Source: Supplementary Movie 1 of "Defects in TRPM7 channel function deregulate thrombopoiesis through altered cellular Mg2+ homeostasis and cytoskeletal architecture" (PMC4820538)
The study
The authors study the cation channel and kinase TRPM7 in megakaryocytes, the bone marrow cells that produce platelets, comparing control mice with mice lacking TRPM7 in megakaryocytes and platelets.

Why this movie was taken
It is the control for intravital two-photon imaging of skull bone marrow in an anaesthetised mouse. Green: anti-GPIX antibody (Alexa Fluor 488), labelling megakaryocytes and platelets. Red: injected tetramethylrhodamine dextran, labelling the vessels. Single panel, 20x water objective. A white arrow is printed in the first frame. The clock runs from 00:00 to 29:55 min; about 360 distinct frames imply roughly 5 s between images. Scale bar 50 µm.

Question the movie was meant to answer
How do megakaryocytes in the marrow of a control mouse behave over half an hour, in shape and in relation to the vessels?

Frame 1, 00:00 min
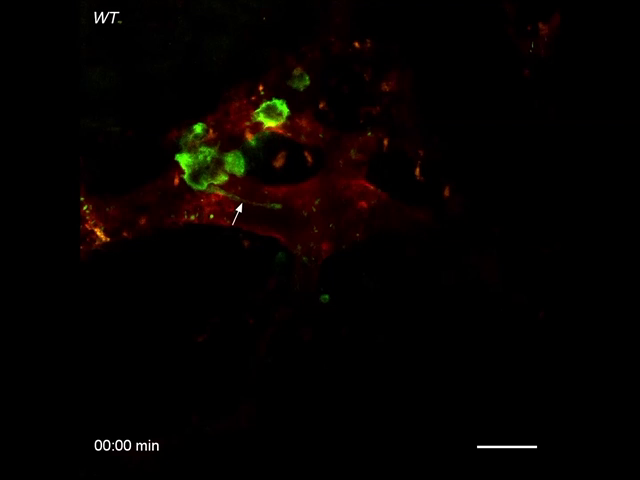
Megakaryocytes, the giant polyploid cells of the marrow, sit against the thin-walled sinusoids and make platelets by pushing long cytoplasmic extensions, proplatelets, through the endothelium into the blood. From other work, sliding and polymerising microtubules elongate these shafts, actomyosin reshapes and branches them, and flowing blood helps pull them out and break pieces off. GPIX, part of the von Willebrand factor receptor, marks both the parent cells and their platelets, while dextran fills the plasma. This control shows how shafts behave when TRPM7, which carries Mg2+, Ca2+ and Zn2+ and has a kinase domain, is intact; its loss could disturb that cytoskeletal remodelling.

Here one megakaryocyte is already making a proplatelet. From its large, lobed body at the sinusoid, a shaft roughly 60 µm long reaches into the dextran-filled lumen and ends in a GPIX-rich swelling, probably a nascent platelet-sized or larger unit. A neighbouring megakaryocyte, about 30 µm across, is rounded with GPIX concentrated at its ruffled edge and has no long extension, so the cells are not synchronised. Small GPIX-positive flecks in the lumen are probably circulating platelets. Spots inside the dextran-free marrow island may be phagocytes that took up dextran. A single frame cannot show whether the shaft is growing.

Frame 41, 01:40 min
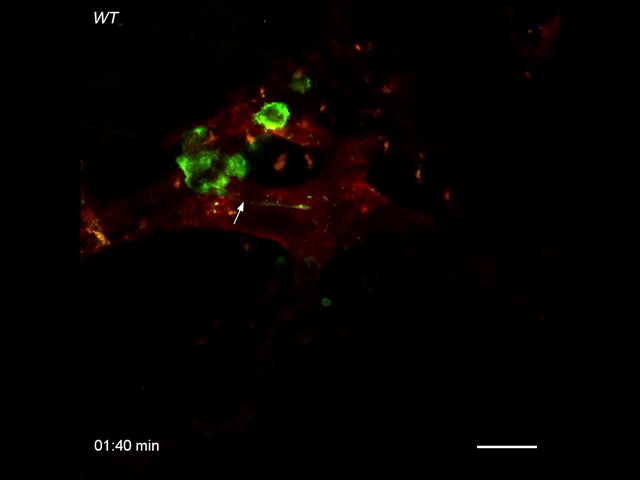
The megakaryocyte is actively lengthening its proplatelet along the sinusoid: allowing for slight tissue drift, the tip advances about 23 µm beyond its starting point, fairly steadily, at roughly 14 µm/min. In culture without flow, microtubule sliding extends proplatelets at only about 1 µm/min, so blood drag probably helps here, pulling on the shaft while its microtubules slide. The straightening shaft fits tension, although flow speed is not measured.

The GPIX-rich tip swells and brightens partway through, then looks slimmer at the end, suggesting that membrane and cytoplasm may be redistributing along the shaft. Meanwhile the stretch beside the cell body fades to a faint trace. The shaft may be thinning there before release, or it may have tilted out of the focal plane; separation is not established. The parent body also shows more GPIX-poor gaps, but a focus shift could explain these. The neighbouring megakaryocyte stays rounded, so rapid extension remains local to this one cell.

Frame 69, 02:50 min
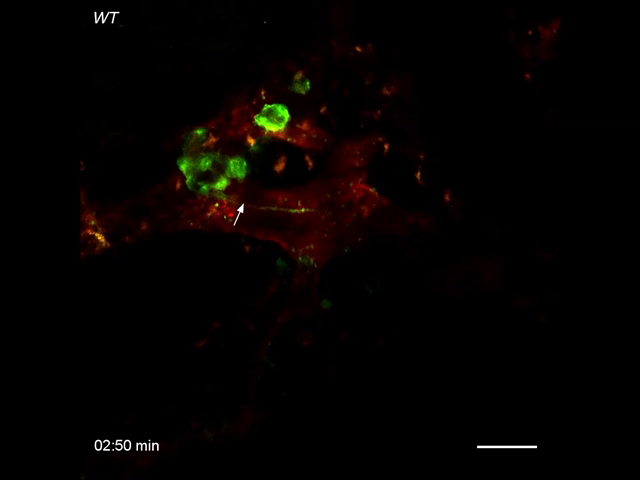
The megakaryocyte keeps feeding a proplatelet that is still attached, but its main shaft stops elongating. The bright end goes on advancing for about 40 s, gaining some 5–6 µm by 02:20, then stays within about 2 µm, so growth gives way to a hold within a few tens of seconds. Drag and microtubule sliding may now be balanced by the shaft's resistance or by membrane supply. From about 02:35 faint GPIX-positive wisps reach some 5–10 µm beyond the bright end; a thin tip may still be advancing, or platelets may be trailing past it.

The stretch beside the cell body becomes visible again as a tapering stalk in line with the shaft, with only a faint gap remaining. This argues against thinning before release; the stalk more likely left the focal plane, although renewed membrane flow could also brighten it.

GPIX is no longer concentrated in a terminal swelling but spreads along the shaft, perhaps as membrane redistributes. The parent's GPIX-poor centre is clearer, but visible volume loss is not established. Free GPIX-positive flecks keep changing position in the lumen, consistent with platelets carried by flow. The neighbouring megakaryocyte remains rounded.

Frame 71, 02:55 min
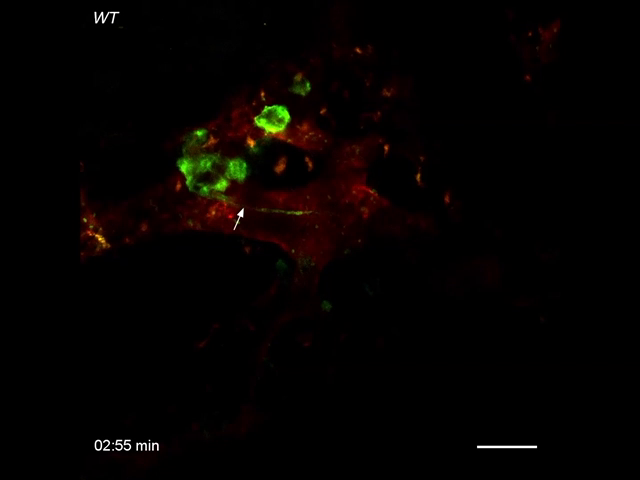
The proplatelet stays attached and taut with no measurable extension, as expected after the halt at about 02:20; five seconds is too short to test slow growth.

The focal plane shifts slightly and abruptly in this step: GPIX across the lobed parent brightens by about a tenth while the neighbour's interior dims, and the tissue slides about 1.6 µm. Small gains must therefore be read cautiously. The clearer stalk beside the cell body, still in line with the shaft across the faint gap, favours continuity over imminent release, but it may simply have come closer to focus.

The bright spots seen on and beside the distal shaft are gone, leaving a smooth, elongated GPIX-rich stretch. Loss this fast fits platelets carried past by flow better than membrane redistributed within the shaft, although the focus shift could contribute. Most other luminal flecks also cannot be matched between the frames, as expected if blood is moving. The rounded neighbour keeps its shape.

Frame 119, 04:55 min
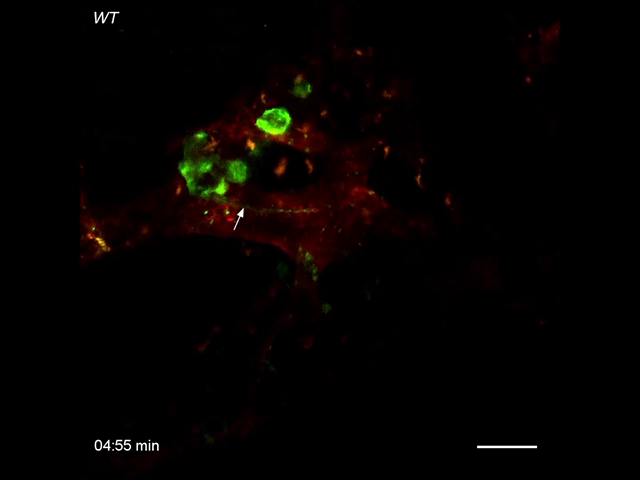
The megakaryocyte holds its main proplatelet shaft in the sinusoid at nearly constant length: the bright end stays within about 3–5 µm for two minutes, probably because flow drag and microtubule sliding are balanced by shaft tension or limited membrane supply. By 03:55 the faint gap near the cell body is bridged by a thin GPIX-positive thread, strengthening the case that the shaft was never severed.

Ahead of the bright end, a fainter GPIX-positive piece about 8–10 µm long appears between 03:00 and 03:25, at times joined by a wisp and at times separated by a gap of several micrometres, and similar faint material lies up to about 20 µm beyond by 03:40. A thin tip may be advancing and shedding a fragment there, but platelets streaming off the shaft would look alike, so release is not established.

After 04:15 the whole shaft dims and becomes finely beaded. This could be thinning into swellings, but a slight focus shift would also dim so thin a structure, and the neighbour's altered outline fits that. The parent's lobe at the shaft base becomes compact and GPIX-rich, perhaps membrane gathering there. GPIX-positive material in the side branch looks denser at the end, probably slowed or adherent platelets. The neighbour remains rounded.

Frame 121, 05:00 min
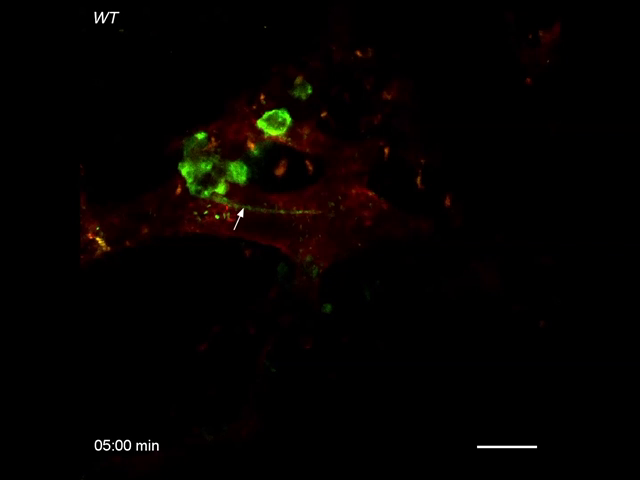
The megakaryocyte still holds one unbroken proplatelet in the sinusoid, and it remains paused: once tissue drift of about 1 µm is allowed for, the tip gains at most 1–2 µm, too little to count as renewed growth. GPIX now runs continuously from the parent body through a tapering stalk into a smooth shaft.

Recovery within five seconds shows that the dimming and beading were not thinning into swellings. In the same step GPIX across the parent rises by about a fifth while the neighbour's interior dims by about a fifth, so the focal plane has shifted abruptly and brought more of the shaft's base into view. The parent's basal lobe keeps its GPIX, so membrane gathering there is neither supported nor excluded.

The GPIX-positive material in the side branch looks fainter but keeps its place, so it is probably lodged there and only partly out of focus, rather than passing through. More flecks lie in the lumen below the parent, probably passing platelets, since no piece is seen leaving the shaft. The neighbouring megakaryocyte stays rounded.

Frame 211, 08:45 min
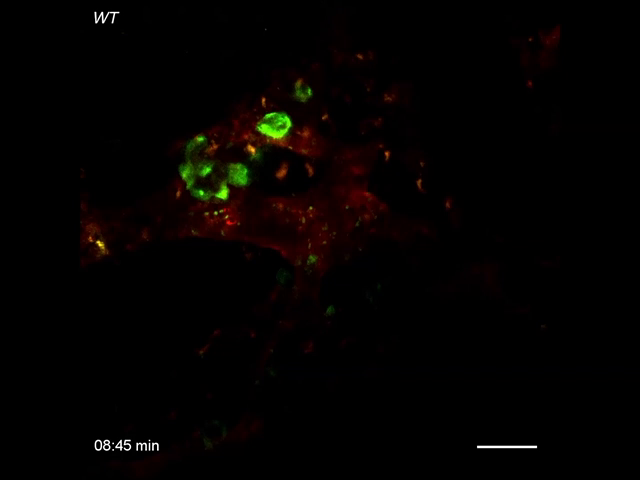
The megakaryocyte's proplatelet fades from view from its base outward, but release into the blood is not shown. The nearest visible part of the shaft lies progressively farther from the parent, by nearly 40 µm between 05:00 and 07:20, while the distal stretch stays in place and dims. At 08:45 a faint GPIX-positive trace of that distal stretch, about 20 µm long, still lies along the old line. A severed piece in flowing blood should have been swept away quickly, so the shaft is probably still held and is leaving the focal plane, with severing or retraction near its base possibly hidden.

The parent's GPIX-poor centre is wider and its lobes look more separate. Membrane loss into the proplatelet could contribute, but the plane is also drifting slowly through the tissue, as the neighbour's changed outline shows. GPIX-positive flecks, probably platelets, keep rearranging below the parent; they may be slowed near the wall, and none can be traced to the shaft. A GPIX-positive body roughly 8–10 µm across now sits at the side-branch mouth. The neighbour still makes no visible proplatelet.

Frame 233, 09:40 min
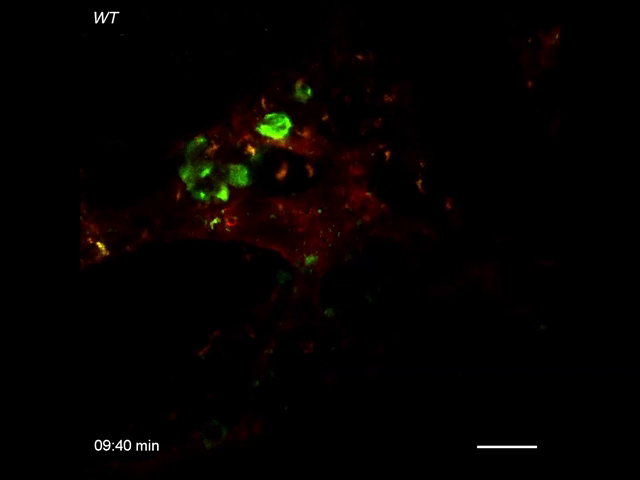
The megakaryocyte is in a quiet phase: its GPIX-rich lobes and GPIX-poor centre barely change over 55 s. Of its proplatelet only a very faint distal trace remains on the old line, so the shaft is probably still in the sinusoid but largely out of the focal plane. The lobes' stability gives no sign of continuing bulk membrane export.

The activity is in the blood. Below the parent, GPIX-positive flecks, probably platelets, shift from a loose row to scattered positions, then gather from about 09:30 into a brighter cluster roughly 8–10 µm across. It lies beside a stationary dextran-rimmed body, possibly a cell or wall irregularity that slows local flow. A clear gap separates the cluster from the parent, so it is not seen budding off.

The GPIX-positive body at the side-branch mouth stays put, about 12 by 8 µm, while its edge loosens and tightens. Its persistence fits lodged material, either platelets held together or a larger megakaryocyte fragment. The neighbouring megakaryocyte remains rounded, with no proplatelet.

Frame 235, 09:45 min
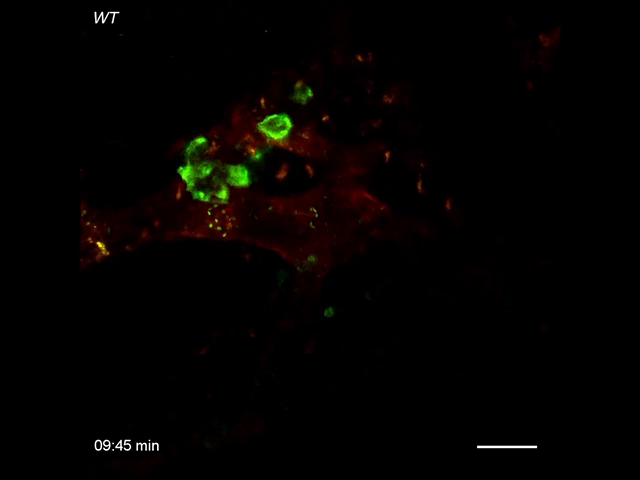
The megakaryocyte stays in its quiet phase. Its lobes keep their arrangement, and no shaft is visible at its base. GPIX across the parent rises by nearly half while the neighbour's interior dims by about a third, leaving a thin GPIX-rich rim. Such opposite changes in five seconds show that the focal plane has jumped, not that membrane has moved. The basal shaft stays hidden even in this new plane, although a faint distal line persists.

In the blood, the compact GPIX-positive cluster is replaced by about ten separate flecks, each roughly 2–3 µm long and spread over some 20–25 µm. That size fits single platelets, so the cluster was probably a loose group that dispersed, or was carried off and replaced, rather than an aggregate or a piece of the old shaft. The dextran-rimmed body loses its sharp outline in the same step, so its apparent loss says nothing about whether it is fixed. The side-branch body keeps nearly the same size and place, supporting lodged material rather than platelets in transit.

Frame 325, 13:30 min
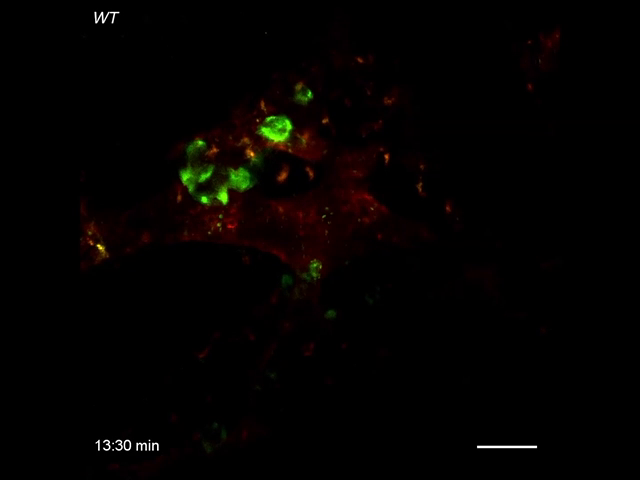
The lobed megakaryocyte makes no new visible proplatelet over these nearly four minutes, and the last faint trace of the old shaft fades by about 11:30, so the shaft's fate is now hidden. By 11:40 GPIX at the cell's vessel-facing edge is concentrated in two bright knobs, which persist to 13:30 while the GPIX-poor centre opens and the lobes separate. This could be cortical actomyosin drawing membrane together, perhaps before another extension. Slow drift of the focal plane through the tissue is an equal contender, since the rounded neighbour changes from a bright rim to a more filled, textured cell.

Platelet-like flecks keep occupying the same lumen patch below the parent, yet their number and arrangement change each time, suggesting local slowing with continual exchange. The dextran-rimmed body is sharp again from 10:20 and stays beside them, so a wall-bound cell or wall irregularity could be disturbing flow.

The GPIX-positive body at the side-branch mouth lengthens by 12:50, then looks denser and granular, about 12 by 20 µm. It is probably collecting platelets or spreading while held in place, though focus may exaggerate the gain.

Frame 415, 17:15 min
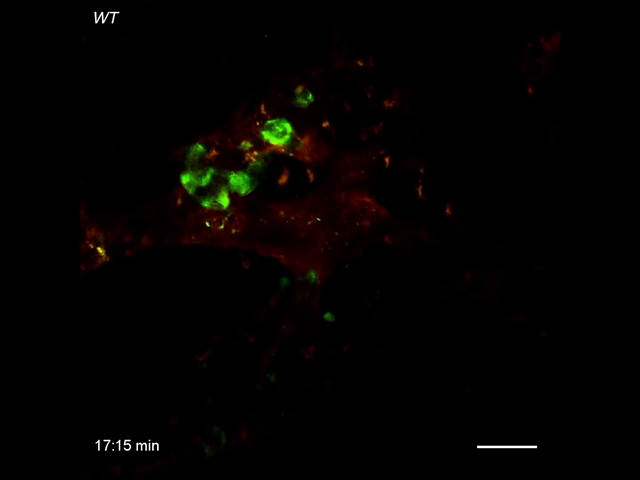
The lobed megakaryocyte's proplatelet probably survives: between 14:10 and about 15:45 a thin GPIX-positive line some 40–45 µm long lies close to the old shaft's path. It is continuous in most frames, bends sideways by a few micrometres from one to the next, and is still there after a group of platelet-sized flecks passes at 15:20. A flexible shaft swaying in the flow explains this better than platelets in file or fragmentation, although no link to the parent is visible. It is faint again by 17:15.

The parent's two GPIX-rich knobs stay distinct through 16:40, then appear joined in one broad lobe. The merger follows an abrupt rise in GPIX across the whole cell at about 16:35–16:45, so a focus shift explains it better than coalescing membrane.

Below the parent, a dextran-rimmed body persists and GPIX flecks curve around it by the end, supporting a fixed obstacle that slows platelets. The GPIX-positive body at the side-branch mouth becomes smooth and compact, about 10 µm across, but does not leave; it looks more like one rounded cell fragment than loose platelets. The neighbour makes no proplatelet.

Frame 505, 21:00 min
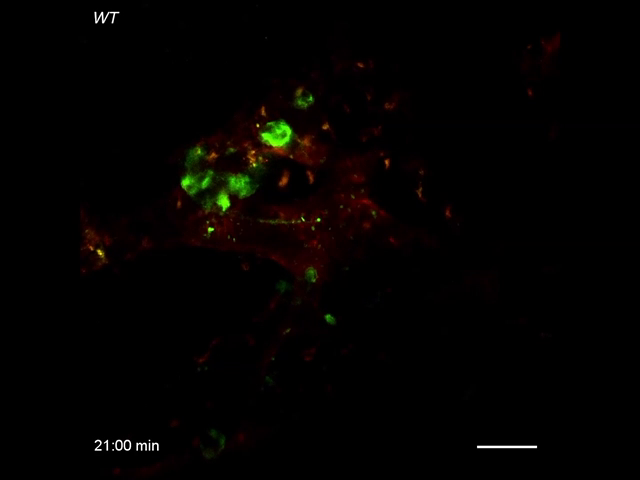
The lobed megakaryocyte again has a proplatelet in view, attached to its vessel-facing lobe. A faint GPIX-positive thread can be followed from about 18:50 and, by 20:20, joins that lobe to the lumen. At 21:00 its middle and distal parts are clearer, with two compact spots near a tip about 80 µm from the parent, while the basal stretch is faint again.

The thread was already about 70 µm long when first traced, too long to have grown in under a minute at the earlier 14 µm/min. It follows nearly the old path, within about 2–3 µm, and the swaying line of some four minutes earlier lay there too, so the original shaft probably survived. The focal plane has meanwhile moved on through the tissue and not come back, so the shaft itself must have shifted in depth to be seen again; a replacement grown unseen remains possible.

The lobe at its base narrows into a GPIX-rich point, possibly pulled by shaft tension. Platelet-like flecks below the parent give way to a few brighter spots, probably retained clumps. The body at the side-branch mouth is rounded with a clear rim, and the neighbour stays rounded.

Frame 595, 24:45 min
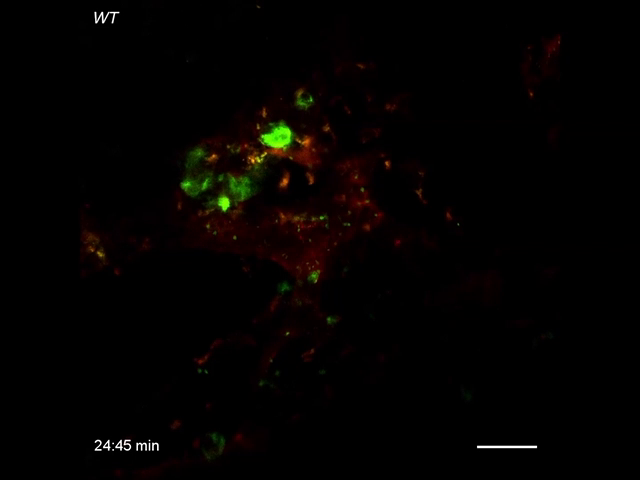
The megakaryocyte's proplatelet is remodelling rather than lengthening. While its tip stays within a few micrometres until about 23:40, the GPIX-rich part of the shaft moves outward: its brightest point travels roughly 25 µm toward the tip between 21:00 and 23:20, about 11 µm/min, as the basal stretch fades. The distal shaft brightens about threefold and widens from some 2.5 to 4 µm. Membrane and cytoplasm may be flowing into the end, as proplatelets in culture form swellings before release; a sloping shaft crossing a drifting focal plane, or platelets catching on it, could look similar. By 24:10 the stretch dims, and at 24:45 it is a broken row of spots with one compact bright spot at its end. This could be early fragmentation, but the slow focal drift seen in the parent's dimming outer lobes is equally likely. No piece is seen leaving, and the link to the parent is out of view.

The parent's basal lobe stays a compact, GPIX-rich knob, with no sign of draining into the shaft. The platelet-like clumps below it scatter, re-form by 22:15 and are sparse at the end, so retention there was brief.

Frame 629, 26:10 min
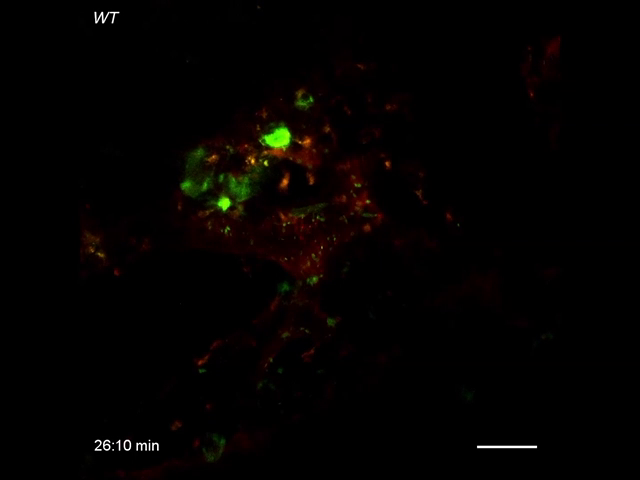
The megakaryocyte's proplatelet persists in the sinusoid without lengthening, and its free end swings toward the dextran-free marrow island. The row of spots becomes a continuous line by 25:00, which weakens the 24:45 suggestion of early fragmentation. Between about 25:05 and 25:20 the shaft lifts into a tilted band about 35 µm long and 7–8 µm wide; its distal end shifts roughly 10 µm sideways while its near end hardly moves. The compact GPIX-positive spot at its former tip stays behind, so that spot is probably a wall-bound platelet, and the tip was only touching it or lying above it. Flow may be swinging a tethered shaft, or the shaft may be flattening as membrane spreads. The near end lies beside a branched dextran-rich cell, a possible anchor, though no link to the parent is visible.

Beyond the band, a faint GPIX-positive strand about 10–12 µm long is clear at 25:55 and 26:10. This could be a caught proplatelet fragment or lined-up platelets, but it is not seen leaving the shaft. Platelet-sized flecks keep rearranging toward the side branch. The parent's basal knob holds its shape, and the neighbour stays rounded.

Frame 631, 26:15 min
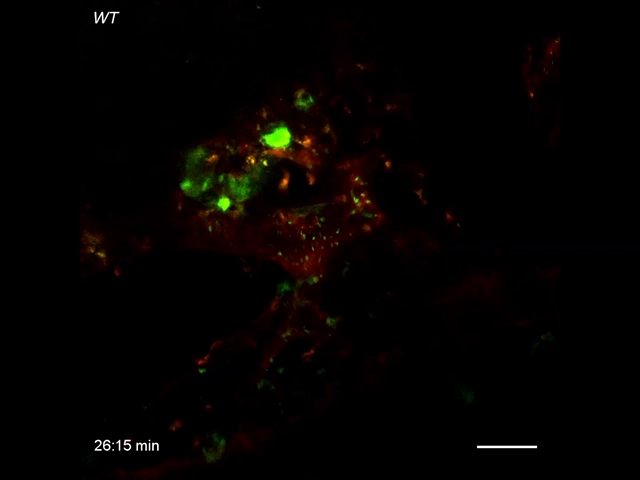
The megakaryocyte keeps its proplatelet in place while the blood beside it turns over. The tilted GPIX-positive band is still about 35 µm long and has not measurably moved, so it is probably anchored out of view rather than drifting free. The whole field brightens a little in this step, so small intensity changes carry no biological weight.

Just under 20 separate flecks, each roughly 2–4 µm long, lie in the lumen between the band and the side-branch mouth. That is only slightly more than five seconds earlier and within the usual scatter, but almost all sit in new positions. Their size and rapid exchange fit single circulating platelets. A burst of release from this shaft is unlikely, since neither their number nor the band's length changes much, although platelets shed upstream cannot be excluded.

By contrast, the strand beyond the tip and the small GPIX-positive body at the side-branch mouth stay put. That favours material caught on the wall over platelets briefly lined up in flow. The parent's lobes are unchanged, and the neighbour remains rounded without a proplatelet.

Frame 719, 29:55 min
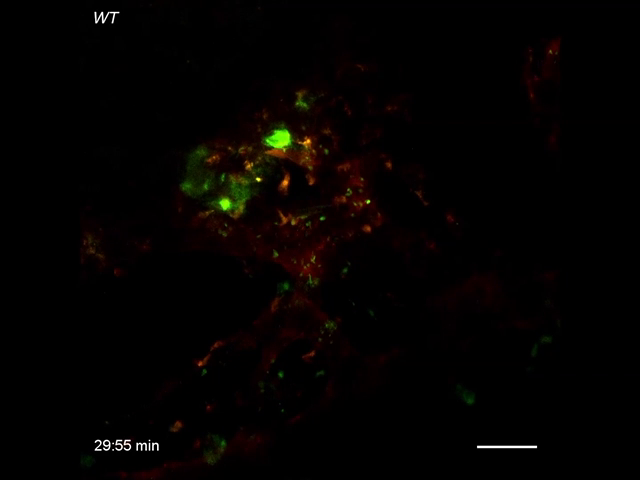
The megakaryocyte ends the half hour with its proplatelet held in the sinusoid, not growing and with no visible release. The GPIX-positive band fades by about 27:40, returns along the same line by 28:30, and at 29:55 is a thin strand roughly 25–35 µm long. A released shaft would not be expected to reappear in place. Because the parent, the neighbour and the marrow around them hardly change over these minutes, the band itself is probably flexing in depth in the flow while tethered, although its link to the parent stays hidden. The parent keeps its basal knob; the slight further dimming of its outer lobes may be slow focal drift.

Beyond the band, the strand breaks into changing flecks, so the 26:15 idea of a wall-caught strand was not borne out. One compact spot at the tip's former position stays fixed throughout, probably an adherent platelet. Thin GPIX-positive pieces up to roughly 10 µm long lie near the side-branch mouth at the end; they could be proplatelet fragments or platelets in file. The neighbour stays rounded, so within this field only one of the two large cells is seen with a shaft.

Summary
Megakaryocytes beside marrow sinusoids make platelets by sending membrane-rich extensions into the blood. In culture, microtubule sliding drives thin proplatelets; electron microscopy of mouse marrow found that over 90% of cells instead enter as thicker protrusions, driven by membrane fusion (PMC6211653). Here one lobed, GPIX-positive megakaryocyte already has a thin shaft about 60 µm long in the lumen at 00:00. The tip advances about 23 µm by 01:40 (roughly 14 µm/min), then the bright end halts at about 02:20, some 29 µm from its start. Fainter material moves up to about 20 µm farther by 03:40; this is the best candidate for a shed tip, but is not proven. The shaft fades from its base outward after 05:00, leaves a distal trace until about 11:00, sways into view at 14:10–15:45, and is traced back to the parent by 20:20. GPIX then shifts toward its tip until 23:20, and at about 25:10 the free end swings sideways. A band persists to 29:55. The neighbour stays rounded, and platelet-sized flecks keep exchanging in the blood.

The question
The movie answers the question partly. In this control marrow, one megakaryocyte keeps its body at the vessel and extends a long, unbranched shaft, about 2.5 µm wide, which grows for some two minutes and then stays tethered and flexible. Frames from 00:00 to 05:00 show this best, including the continuous link at 05:00; those at 14:10–15:45 and 20:20–21:00 support persistence. The neighbour shows that not every megakaryocyte produces at once. Changes in cell-body shape stay uncertain, because the focal plane drifts slowly one way through the tissue, with abrupt shifts at 02:55, 05:00 and 09:45. One producing cell cannot define normal behaviour or TRPM7's role. The genotype rests on the WT label; the file captioned as the control carries the knockout label, so captions and files appear to be mismatched.

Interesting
First, the shaft elongates in a burst and then stalls within tens of seconds. Tension or a limited membrane supply could set its length. The stall of the bright shaft is well supported, the cause is a guess. Fast z-stacks with measured flow, plus microtubule or dynein inhibition, would test it.

Second, GPIX moves outward along the shaft between 21:00 and 23:20 at about 11 µm/min, and the distal part thickens while the tip stays put. This could be membrane filling a future platelet-forming end. The shift is well measured, but a sloping shaft crossing a drifting focal plane could mimic it. Volume imaging with a membrane dye bleached in one segment would distinguish these.

Third, a GPIX-positive body stays at the side-branch mouth from about 05:00, becoming rounded and mostly 10–15 µm across. It could be a lodged megakaryocyte fragment, a small cell or a platelet clump. Its persistence is fairly certain, its nature is not. Nuclear labelling, then electron microscopy of the same site, would tell.

